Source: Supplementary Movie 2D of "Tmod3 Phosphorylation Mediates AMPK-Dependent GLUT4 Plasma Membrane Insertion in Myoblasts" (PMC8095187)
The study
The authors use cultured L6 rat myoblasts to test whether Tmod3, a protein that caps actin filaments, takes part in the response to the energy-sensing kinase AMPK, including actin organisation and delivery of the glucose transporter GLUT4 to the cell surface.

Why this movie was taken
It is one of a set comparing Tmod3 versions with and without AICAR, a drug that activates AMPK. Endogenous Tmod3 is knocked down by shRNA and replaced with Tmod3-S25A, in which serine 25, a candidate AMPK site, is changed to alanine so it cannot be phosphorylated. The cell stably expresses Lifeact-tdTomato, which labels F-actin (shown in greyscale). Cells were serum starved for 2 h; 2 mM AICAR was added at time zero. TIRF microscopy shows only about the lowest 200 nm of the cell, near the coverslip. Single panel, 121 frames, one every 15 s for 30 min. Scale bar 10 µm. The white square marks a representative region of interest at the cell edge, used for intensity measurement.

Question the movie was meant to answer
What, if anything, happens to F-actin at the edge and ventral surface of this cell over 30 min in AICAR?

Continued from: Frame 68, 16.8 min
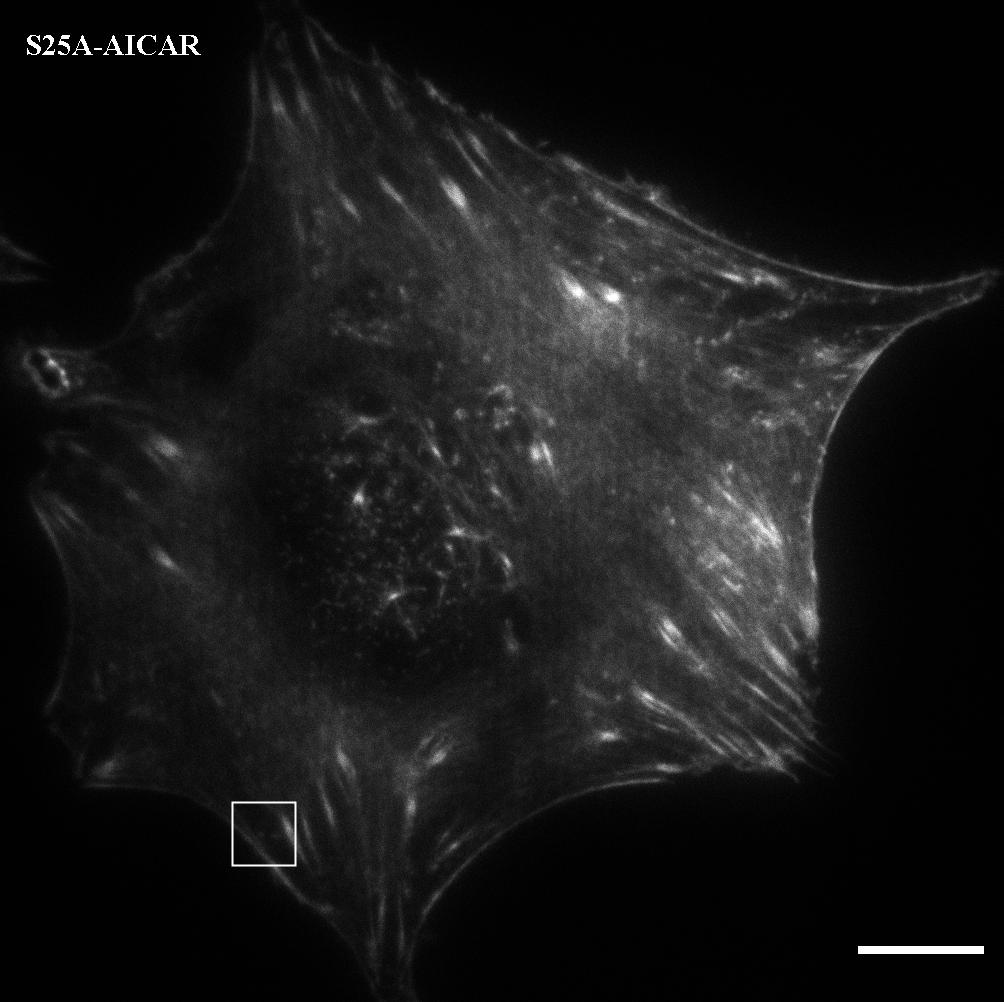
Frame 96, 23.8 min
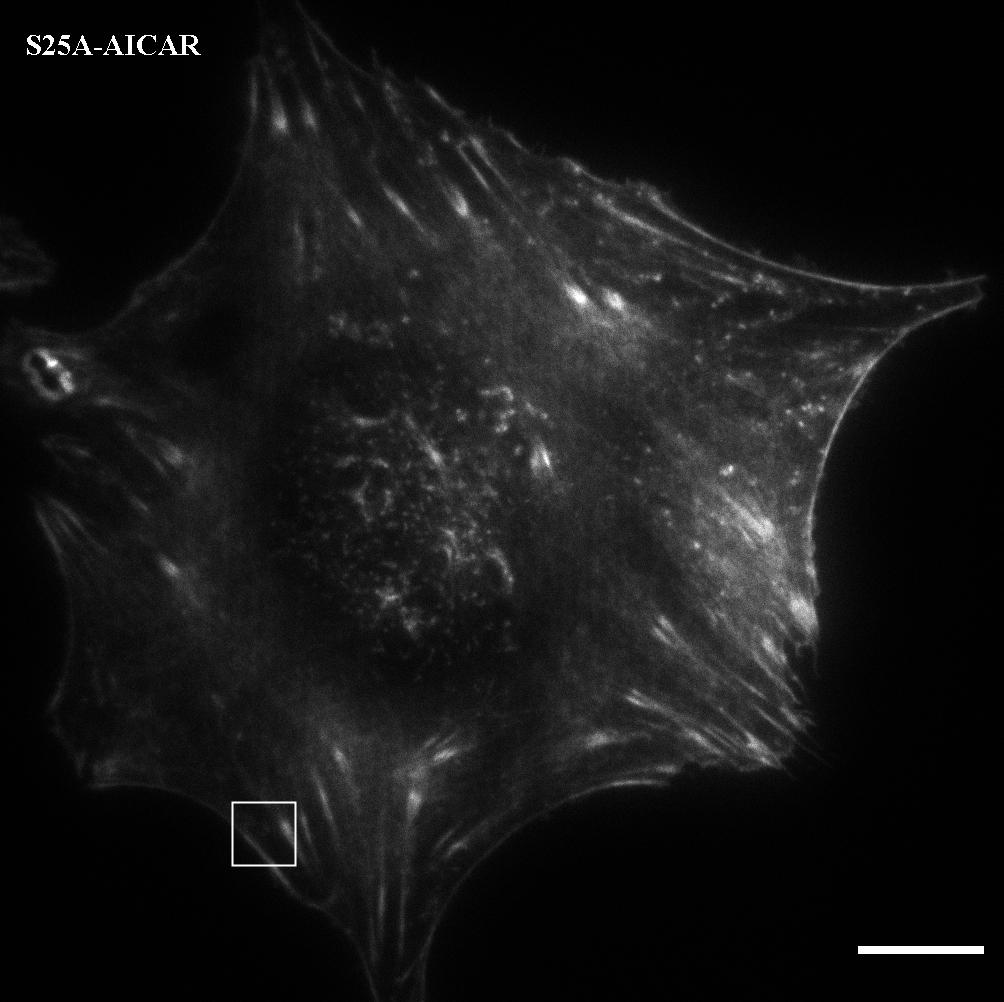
The cell redistributes load among slowly sliding adhesions while its central cortex turns over again. Adhesion-linked streaks have now moved typically 1.5 µm inward since the start. At the lower end of the concave edge a bundle grows larger and brighter, probably as it takes more tension. The neighbouring serrated corner has drawn back by about 1 µm, leaving thin threads that are probably retraction fibres, and a notch opens between it and that bundle.

Beneath the centre, several of the bright nodes and straight filaments of 16.8 min give way to a denser field of puncta and short, curved fragments, clearest after 22.5 min, although the aster toward the lower side survives. Severing of the bundles with new assembly at many small sites would explain this, and it shows that the earlier loosening was also temporary. The long extension shortens slightly and its tip becomes blunt. Discrete puncta flicker near its base without advancing the edge.

The opposite ring brightens and thickens but stays open, more than ten minutes after forming, so a stable folded ruffle or podosome-like structure now seems likelier than a macropinocytic cup. From about 20 min the tip of a separate cell nearby begins to broaden toward it.

The boxed cable remains thin, with no sustained edge-wide actin gain after nearly 24 min in AICAR.

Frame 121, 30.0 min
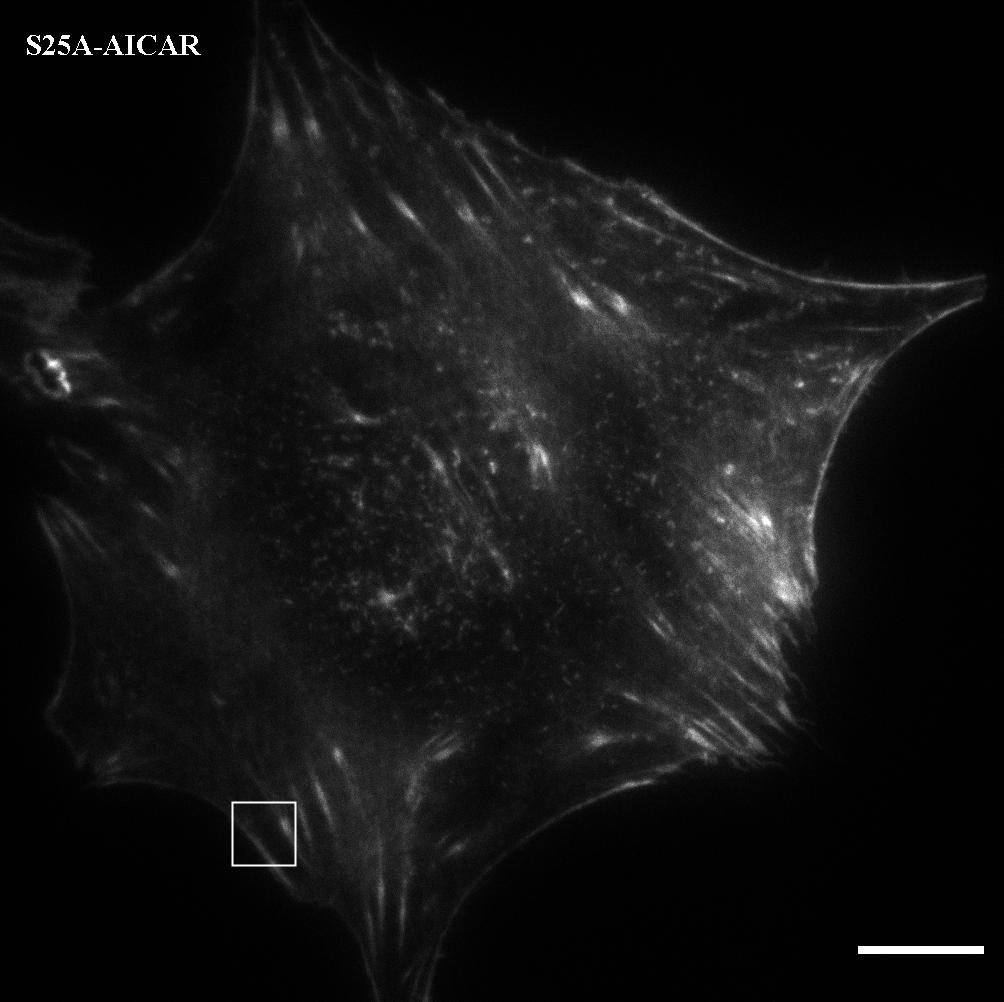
The cell ends the half hour still recycling its ventral actin and still drawing its adhesions inward, typically 1.7 µm from where they began. Beneath the centre, fine puncta and short rods stay about as numerous as at 24 min. More of them show in the dim zone around it, most clearly after 28 min. New scattered assembly could explain this, but similar fine pieces lay there in the first minutes and the diffuse signal has been falling, so they are probably being unmasked at least in part. Beside the centre, parallel filaments form by about 27 min, then dim by 30 min: another transient bundle.

The serrated corner draws back further, and the bright bundle above it shifts inward by about 2 µm, leaving thin threads outside. Contractility is probably outpulling adhesions there, while the extension keeps its reach and the arc between the serrated corner and the pole bows further outward. A neighbouring cell, probably, pushes a broad lamella about 3 µm toward the ring, which narrows.

The boxed cable stays thin and its adhesion streak dims slightly. Over 30 min, this S25A cell shows active turnover, sliding and local protrusion but no edge-wide actin build-up. A blunted AMPK response is one reading; a cell whose edge would not have responded anyway is another, so several cells of each kind are needed.

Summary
This L6 myoblast holds its shape by balancing contractile stress fibres against adhesions, while a faster actin network turns over beneath its centre. Tension wins slowly: adhesion-linked streaks slide toward the cell centre throughout, typically 0.2 µm by 3 min, 0.9 µm by 13 min and 1.7 µm by 30 min. The long extension retracts from the first frames, losing 4-5 µm by about 7 min, then regrows from about 10.5 min. The pole beyond the boxed arc ruffles from about 6 min and advances out of view by about 10 min. The edge opposite the extension forms a ruffled tuft that becomes an actin ring by 12 min and persists to the end. The serrated corner exchanges its fine network for straighter bundles by 13 min, then draws inward by 30 min, probably because tension outpulls its adhesions. Centrally, nodes, bundles and meshwork form and disperse; the first star and long bundle are lost, but small puncta and rods are about as numerous at the end as at the start. Diffuse ventral signal rises by 8.8-16.8 min and later falls; fine cortex, unbound Lifeact, membrane height or focus could explain this. Severing, reassembly and myosin pulling probably drive the turnover, but none was measured.

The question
Edge actin shows no sustained, edge-wide increase in AICAR. The outermost 1 µm of the cell stays within 7% of its starting signal while the interior falls by about 16%; the boxed cable stays thin, and the mean signal in the box ends about 9% lower. A streak in the box becomes prominent largely because it slides in from the border. Locally, protrusion, retraction and the ring show that edge actin can remodel. Ventral actin turns over without a clear lasting gain. The movie answers for this cell only, and bleaching or focus could mask a small gain. It does not by itself support a requirement for serine 25: in the companion movies, measured alike, the edge is also nearly flat in one wild-type Tmod3 cell in AICAR (8% lower) and in untreated S25A and wild-type cells (5% higher, 4% lower). More cells and proof of AMPK activation are needed.

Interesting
1. The actin ring assembles from about 9 min, encloses two dark centres and stays almost fixed to 30 min, while a lamella, probably a neighbour's, approaches from about 20 min. It may be a podosome-like adhesion or stable folded ruffle. Its persistence is clear, its identity uncertain. Vinculin, cortactin and Tks5 labelling, with dextran uptake, would distinguish these from a macropinosome.

2. The extension retracts at about 1 µm per minute at first and regrows at up to nearly 3 µm per minute, filling the gap between the two threads left behind. Remaining adhesions may guide it; I am moderately confident. Imaging paxillin with a membrane marker, or cutting the threads by laser, would test this.

3. Adhesions slide inward without a general collapse. In other cells sliding follows a local rise in traction [PMC11217342]. Streaks also move, by about 0.7-1.5 µm, in the companion cells with and without AICAR, so this is probably basal contractility rather than an effect of AICAR or S25A. Traction force microscopy with labelled paxillin and myosin, at matched light exposure, would test this.

